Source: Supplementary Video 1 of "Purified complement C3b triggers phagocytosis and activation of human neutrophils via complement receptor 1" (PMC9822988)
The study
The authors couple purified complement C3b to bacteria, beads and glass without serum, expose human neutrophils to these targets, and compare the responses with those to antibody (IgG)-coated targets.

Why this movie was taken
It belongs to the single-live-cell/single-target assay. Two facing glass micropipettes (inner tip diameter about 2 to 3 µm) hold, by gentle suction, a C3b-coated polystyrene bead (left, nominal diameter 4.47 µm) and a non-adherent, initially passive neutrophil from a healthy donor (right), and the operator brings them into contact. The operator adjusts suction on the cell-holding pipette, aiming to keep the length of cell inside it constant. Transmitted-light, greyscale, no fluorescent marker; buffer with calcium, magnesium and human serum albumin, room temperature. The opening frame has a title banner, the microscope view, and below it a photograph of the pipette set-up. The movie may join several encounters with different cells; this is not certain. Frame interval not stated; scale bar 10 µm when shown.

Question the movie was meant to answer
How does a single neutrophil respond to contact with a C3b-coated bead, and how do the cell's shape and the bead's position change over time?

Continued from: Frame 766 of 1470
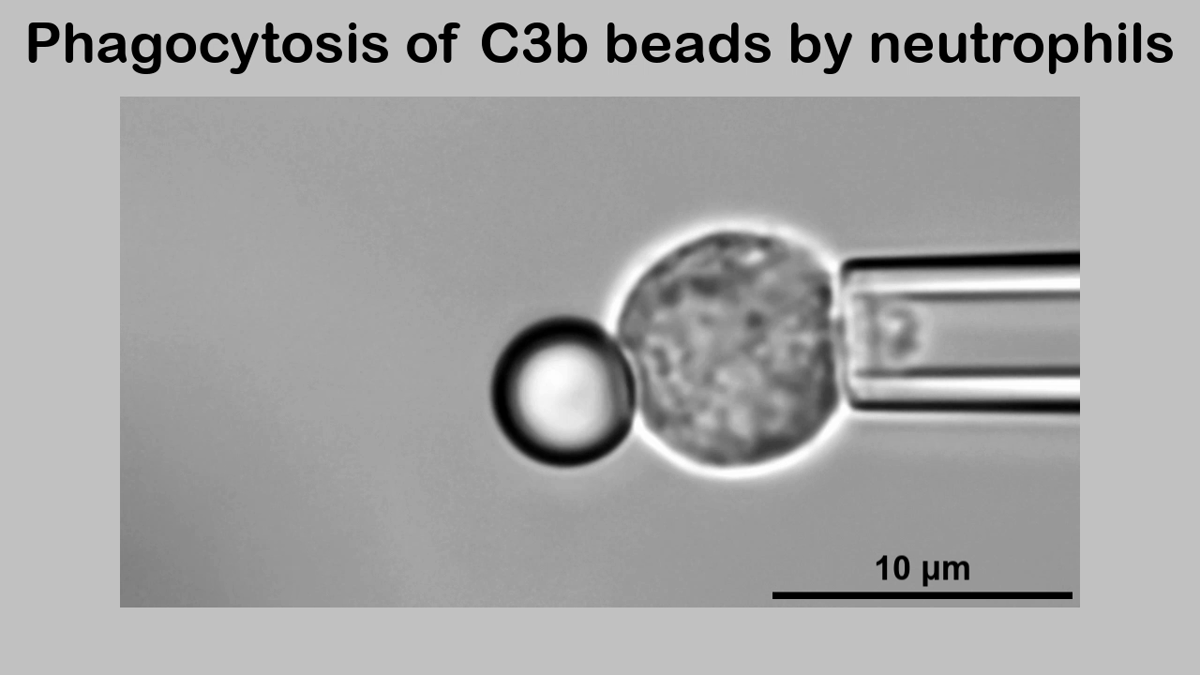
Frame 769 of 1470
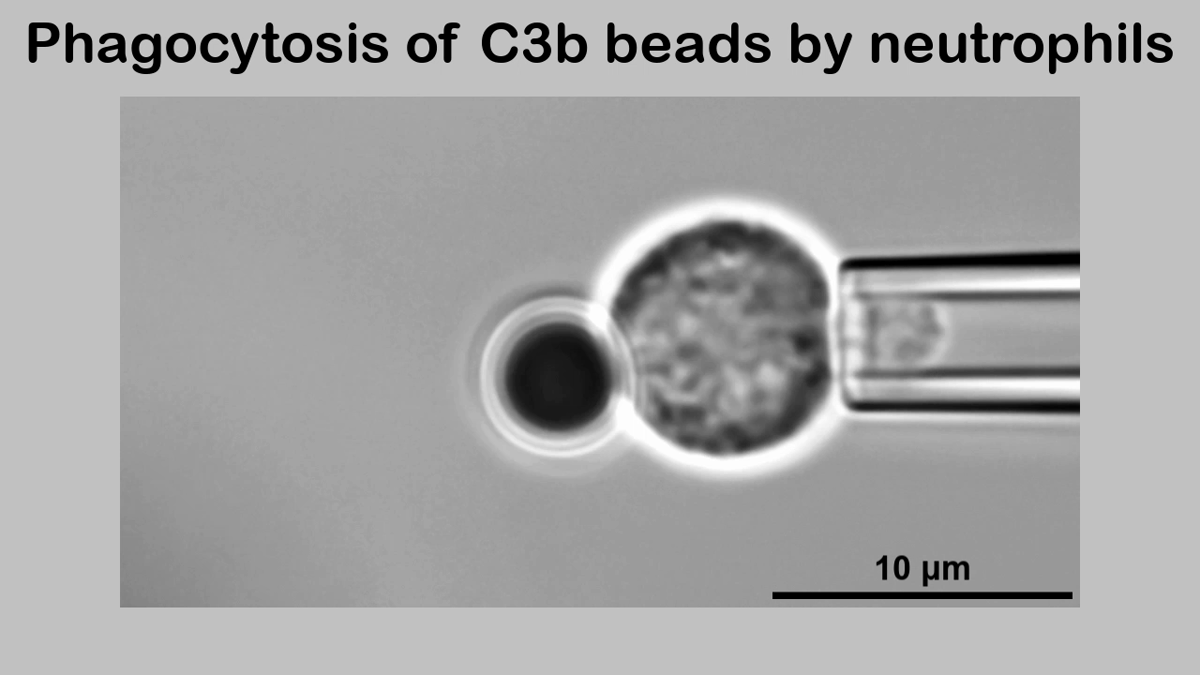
The neutrophil still only tethers the C3b bead; no uptake has begun in this short interval. The bead shifts about 0.7 µm, mostly sideways, while the cell body moves roughly 0.5 µm the same way and the distance between their centres hardly changes. Much of the displacement is therefore probably the cell and bead moving together, with a little rotation or sliding at the contact. That the bead follows the cell fits C3b-receptor bonds holding it, but gives no sign of an actin-driven inward pull.

The cell portion inside the pipette lengthens from about 2.7 to 3.5 µm, without the body being drawn away from the bead. Altered suction or a slightly softer cortex could each do this, and the body stays round. No membrane lip climbs the bead; the overlap at its near edge, its reversed contrast and the darker cell rim come with a focus change, so they are not evidence of a cup or of actin accumulating under the membrane.

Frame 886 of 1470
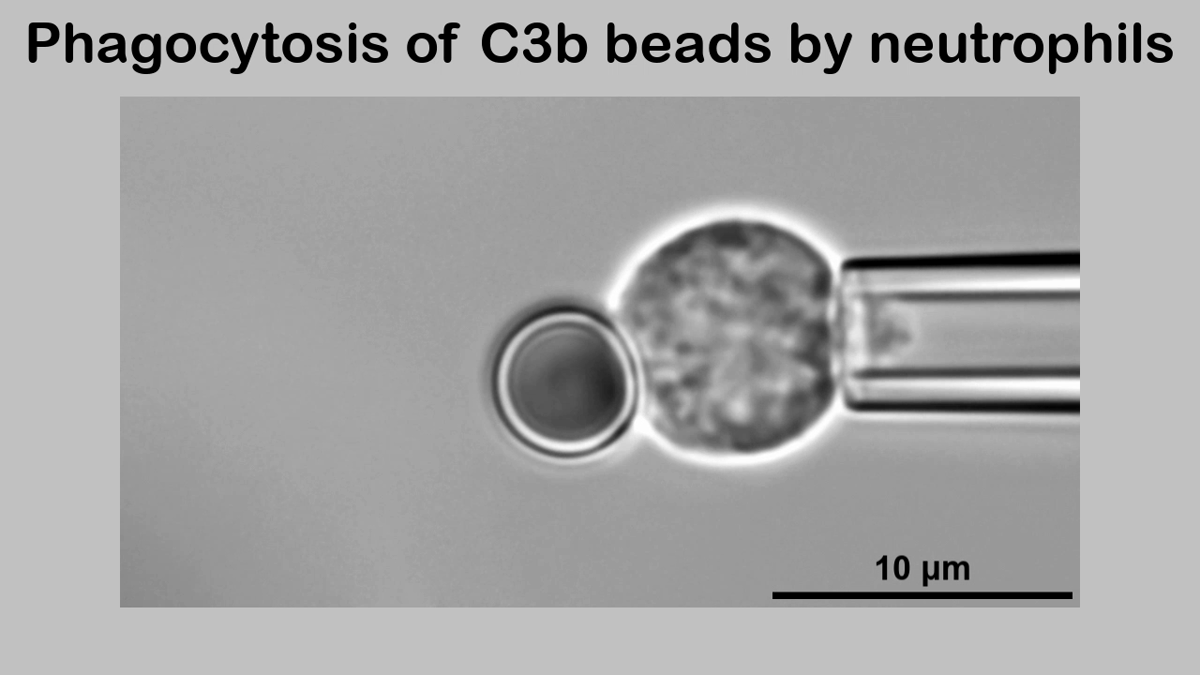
The neutrophil is still in its lag phase for most of this interval: it keeps the C3b bead tethered without engulfing it. Bead and cell body wobble together, the bead by up to about 1.2 µm from side to side and 0.6 µm along the pipette axis, yet their centre-to-centre distance only fluctuates between about 5.6 and 6.0 µm, so no sustained inward pull has started. The bead stays on the same patch through this jostling, which suggests the bonds, probably C3b-CR1, resist thermal and fluid forces.

At the very end, a faint dark thickening appears on the bead's shoulder away from the pipette axis that earlier frames in similar focus lack. It could be the first cell edge creeping along the bead, but the focus is changing too. Elsewhere the bead's changing contrast simply tracks focus.

The aspirated portion retracts from about 3.5 to 2.4 µm, mostly in the later half of the interval. That reverses the earlier lengthening, so lasting cortical softening is now unlikely. The operator easing suction is the simplest cause, although rising cortical tension would look the same. The returned volume, roughly 5 µm³, is too small to visibly enlarge the body.

Granules and perhaps nuclear lobes keep rearranging, with no clear granule-free zone at the contact, so any signalling there remains unseen.

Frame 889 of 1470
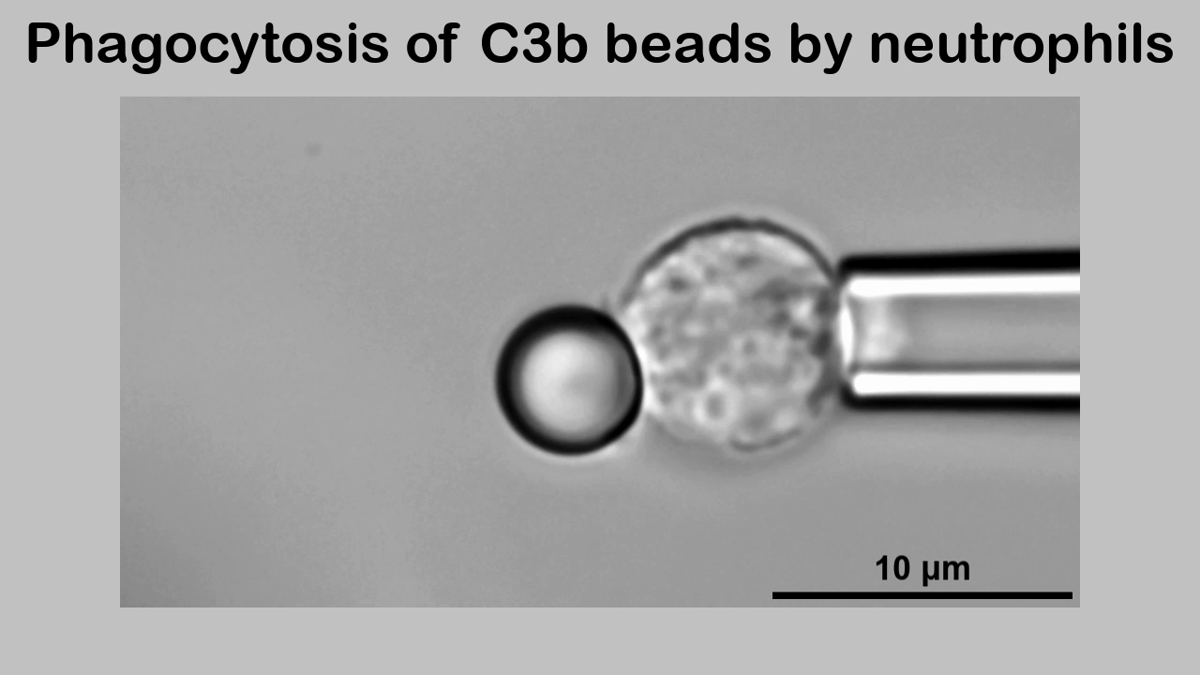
The neutrophil still holds the C3b bead outside its body, and most of the sudden change in appearance comes from a focus shift, which reverses the contrast of the bead, the cell rim and the pipette together. The bead moves only about 0.2 µm, within its earlier wobble, so no inward pull has begun. The aspirated length also stays close to 2.3 µm, and the body remains round.

One detail deserves following: a faint, sub-micrometre tip of material now sits where the cell meets the bead's upper shoulder. It could be the first edge of an actin-driven cup, but it could equally be a surface fold that this focal plane reveals. The free rim also looks slightly uneven, perhaps the small wrinkles that other work shows supply membrane for uptake.

The cytoplasm is granular up to the contact, with no clear zone that would suggest actin gathering there.

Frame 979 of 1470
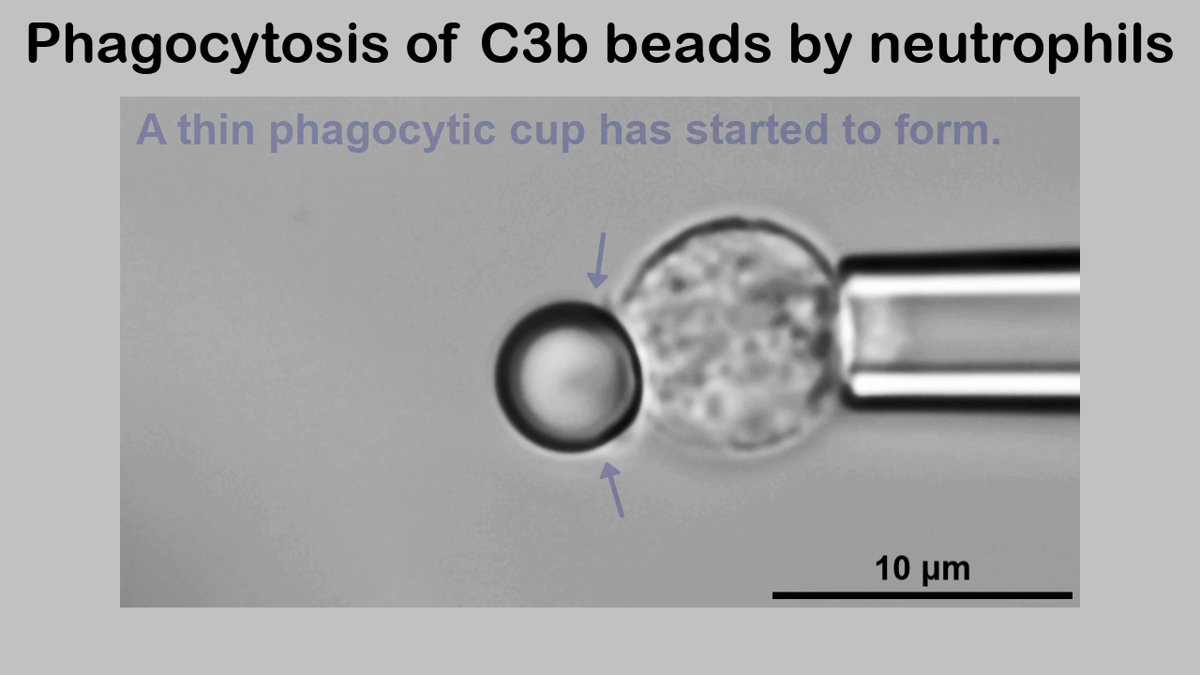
The neutrophil has probably begun to engulf the C3b bead. The authors' arrows mark faint cell edges on both of its shoulders, which strengthens the cup reading of the tip I left open between cup and surface fold. The upper tip is the clearer; the lower edge is barely resolvable. Together they suggest lips reaching about 1 to 1.5 µm past the near pole, probably pushed along the bead by local actin polymerisation as fresh receptor-C3b bonds form at their margin.

The bead has not moved inward beyond its earlier wobble, and the body stays round. Lip advance therefore seems to precede any strong inward pull, with the thin lips hugging the bead rather than pushing it outward. Neither aspirated length nor cytoplasm changes noticeably, and no granule-free zone is visible yet.

The unchanged granule pattern beneath the caption indicates a held image, so this pause says nothing about cup growth rate.

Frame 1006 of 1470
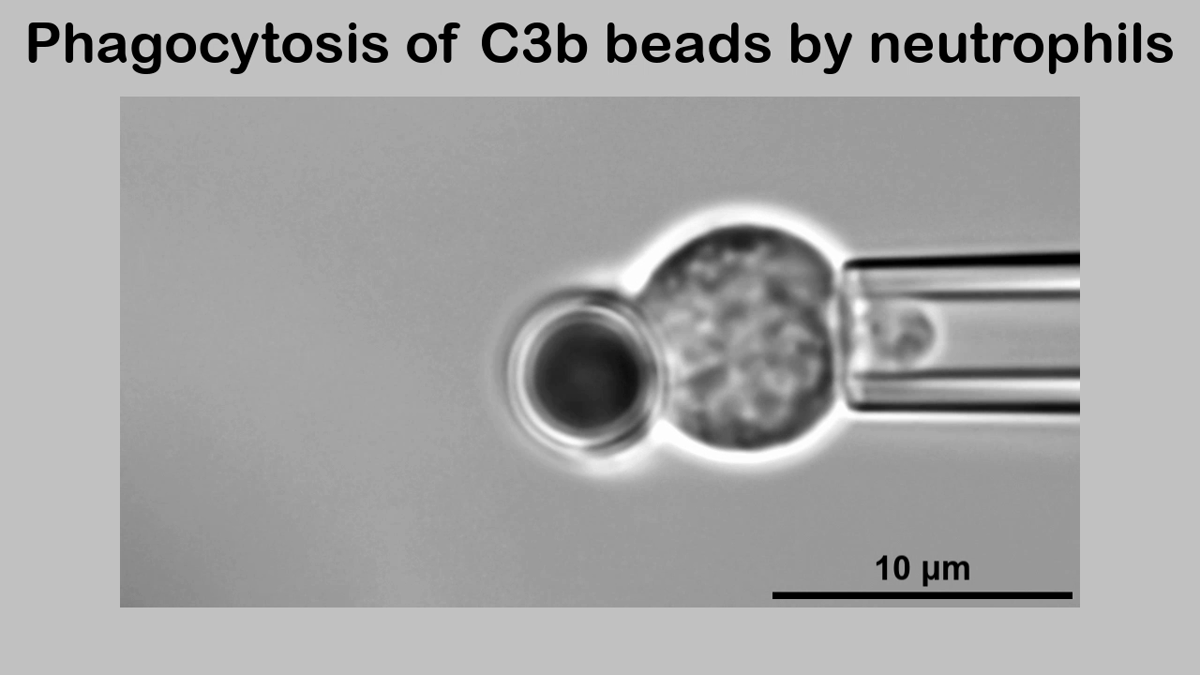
The neutrophil is now drawing the C3b bead inward as it builds the cup. The bead moves steadily toward the cell by about 0.5 µm, and the centre-to-centre distance shortens from about 5.8 to 5.4 µm. Unlike the earlier wobble, this movement does not reverse and continues at one focal setting, after an initial refocusing. It supports the order suggested before, with thin lips first and measurable pull second. In antibody-bead uptake, cortical tension on a firmly adherent target, without evident myosin-driven pulling, accounts for most inward travel [PMC3029235]; the same is plausible here, though the movie reports no force.

Dark bands of cell material hug both bead shoulders, and the one away from the pipette axis thickens into a small bulge. The lips may now approach the bead's equator, although diffraction rings hide their exact edges. The rounded part of the body narrows from about 7.8 to 7.5 µm and shifts slightly toward the pipette, and its flank slopes more directly toward the bead. This is what would happen if cell material moved out of the body into the cup.

The aspirated portion lengthens from about 2.5 to 3 µm, too small a volume to explain the bead's movement; suction or cortical softening could cause it. The contact side looks slightly paler, but no distinct granule-free wedge is established.

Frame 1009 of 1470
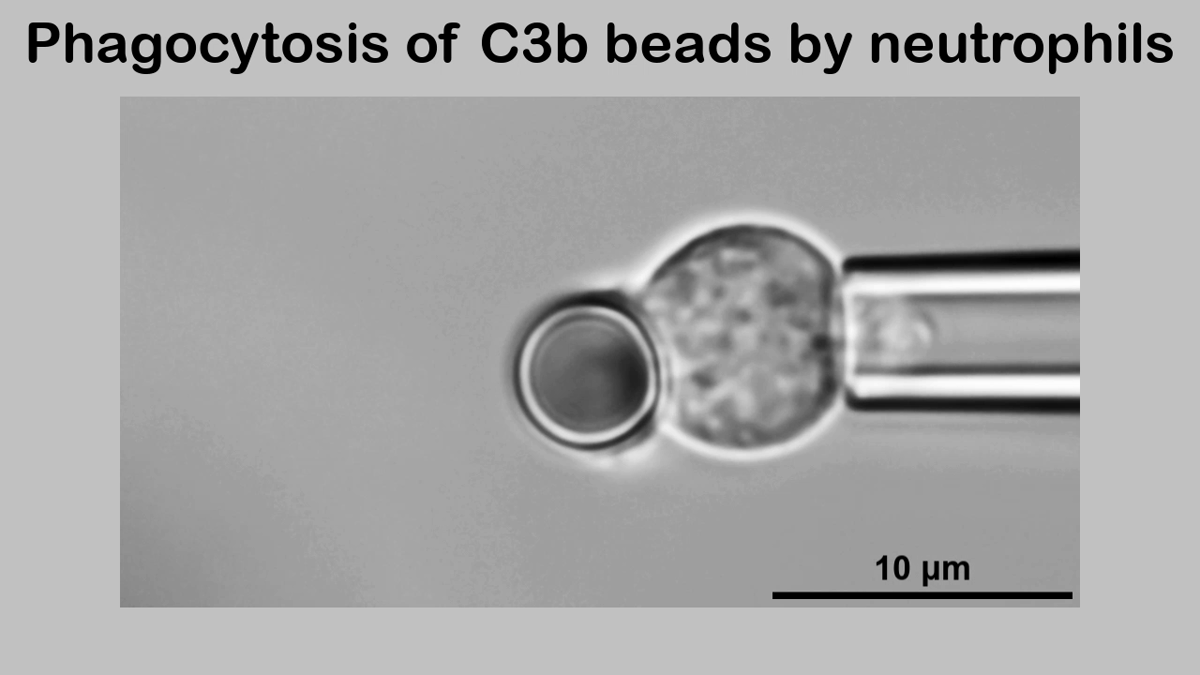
The neutrophil is still in the cup-building phase, with no further measurable inward pull: the bead shifts by only about 0.1 µm, within its wobble, and the body and aspirated length are essentially unchanged. Almost all of the change in the bead's appearance is a focus shift, but the new plane shows the cup better.

The lip on the shoulder nearer the pipette axis is a smooth, tapering band up to about 0.7 µm thick, whose thin edge seems to run past the bead's equator. The opposite lip is a paler wedge that also tapers to, or slightly beyond, the equator. The cup has thus probably covered about half of the bead, with lips of unequal bulk but similar reach. A lopsided cup remains one possible explanation for the bead ending up closer to the pipette axis, although the focal plane may exaggerate the difference.

Neither lip shows the body's granular texture, as expected if dense actin fills the lips and excludes granules, although they may be too thin to tell. Granules still lie close to the contact, so the wedge seen after uptake has not yet formed.

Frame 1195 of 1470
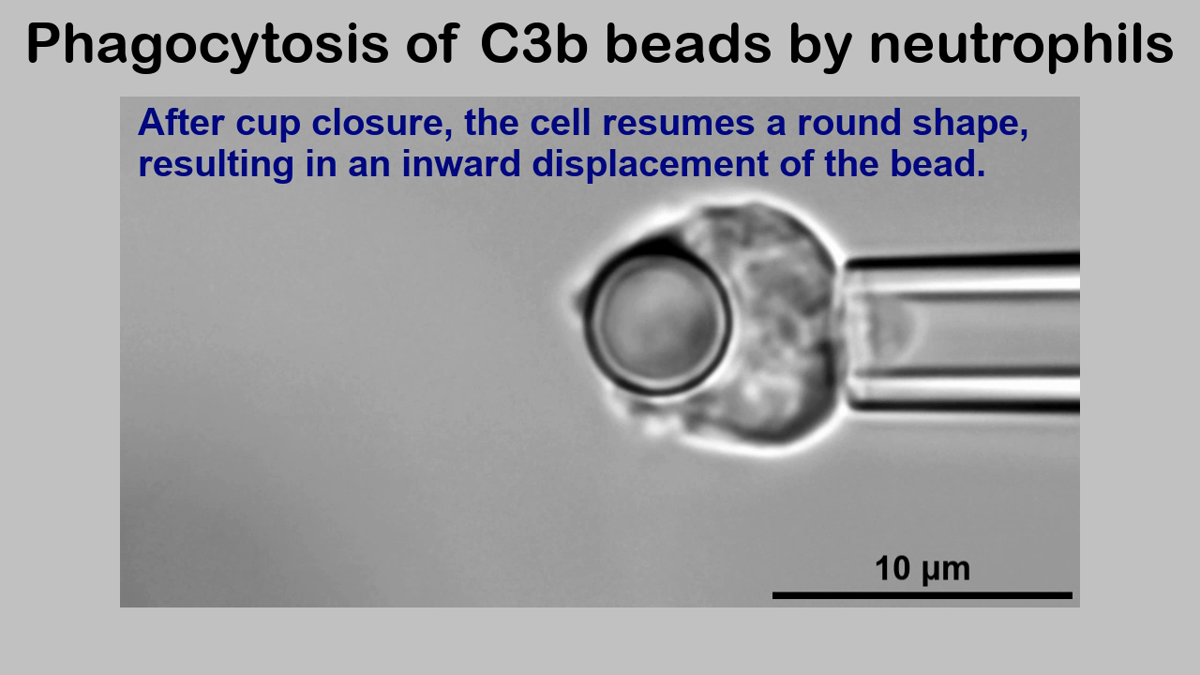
The neutrophil completes engulfment and is pulling itself back together, carrying the C3b bead inward. The authors' marks put both lips past the equator, and the cup remains unchanged during a held image. Once motion resumes, the bead swings about 2 µm sideways across the pipette axis and about 1 µm inward as membrane envelops it, leaving a waist between cup and body. Uneven lip forces or rotation could cause this swing, which later partly reverses.

The waist then fills and the bead keeps moving inward, ending about 2.4 µm closer to the pipette than before. Most inward travel thus accompanies or follows envelopment, probably because cortical tension rounds the stretched cell around a firmly bound bead, as proposed for antibody-coated targets [PMC3029235]. The aspirated portion shortens by about 1 µm during envelopment and only partly lengthens afterwards, arguing against suction.

Rounding is incomplete: the surface is ruffled, with a small pointed tip beyond the bead. A dark, granule-free wedge now emerges beside the bulkier lip, consistent with lingering cup actin. The caption reports closure, but membrane fusion is not resolved.

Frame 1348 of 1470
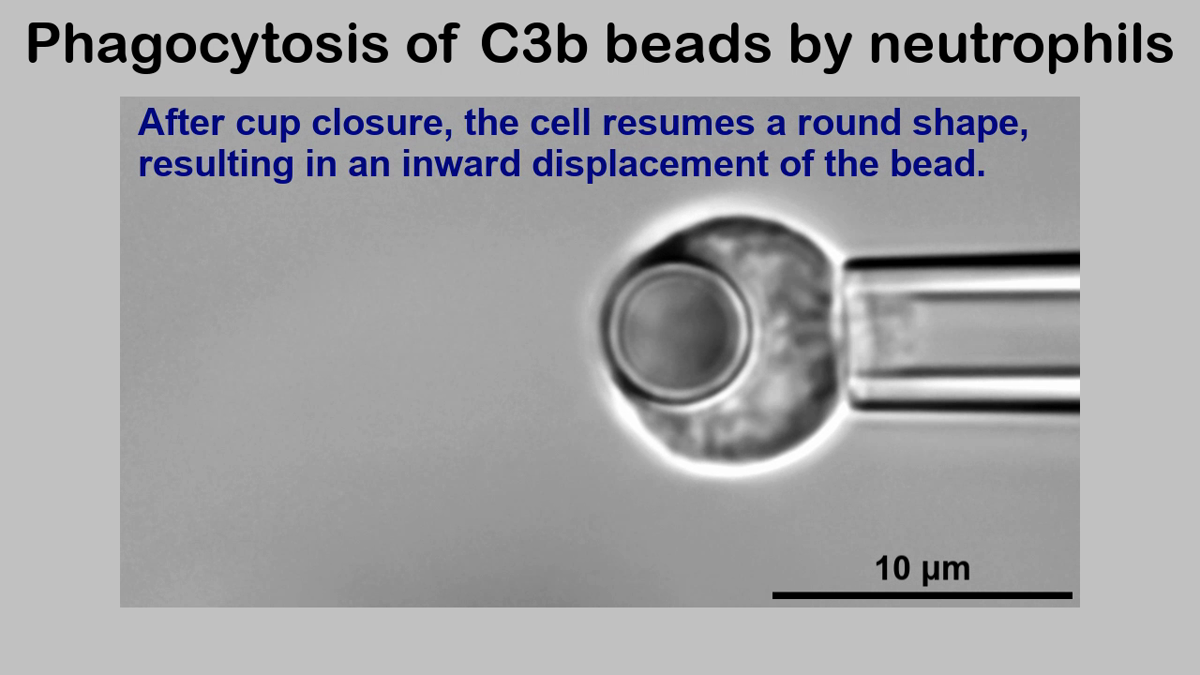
The neutrophil restores its nearly spherical resting shape after engulfment, probably because protrusive actin at the cup disassembles while cortical tension takes over. Recovery comes in steps: the ragged flank smooths first, leaving a taut, cone-shaped cell, and only later does the pointed cap over the bead blunt and disappear. The body shortens by about 1 µm and broadens slightly, becoming nearly as wide as it is long. Smoothing need not mean that membrane is lost; folds may persist below the resolution.

The C3b bead ends about 0.6 µm closer to the pipette, but not steadily: it moves in by about 0.6 µm, slips back by about 0.4 µm, then moves in again as the cap disappears. The aspirated part lengthens and then shortens by about 0.7 µm along with the first advance and retreat, so altered suction may have rocked the whole cell. The final advance occurs with a nearly constant aspirated length, and the bead comes about 1 µm closer to the body's centre overall, which fits a bead carried inward by the reshaping cell.

The bead still lies beneath the front surface, with granular cytoplasm curved around its inner side. The dark, granule-free wedge changes shape but does not shrink overall, perhaps as residual cup actin, although refraction in the narrow gap between bead and membrane could contribute.

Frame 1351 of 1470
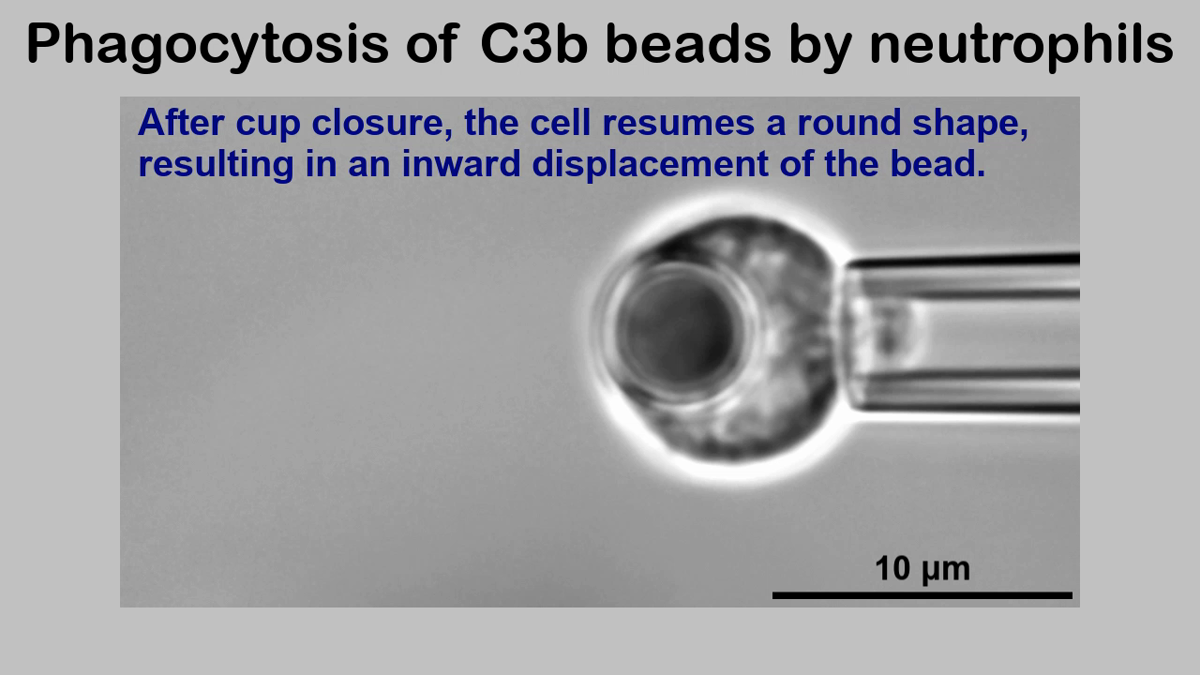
The neutrophil has essentially reached its rounded, bead-containing state, with no further inward travel of the bead in this short interval. The body stays about 8 µm in both directions, the bead shifts by no more than about 0.1 µm, and the main granule patches keep their places. Nearly all of the change is a focus shift, which darkens the bead and sharpens the aspirated tip without lengthening it beyond about 2.6 µm. Cortical tension and the resistance of the cytoplasm are probably close to balance.

The granule-free wedge beside the bead keeps about the same area but looks softer and slightly less dark in this plane, too abruptly to count as actin disassembly. Its darkness is therefore a poor measure of cup actin. It is still there, so granules have probably not refilled that corner. Diffraction rings now obscure the thin cell layer over the bead, so phagosome sealing remains unresolved.

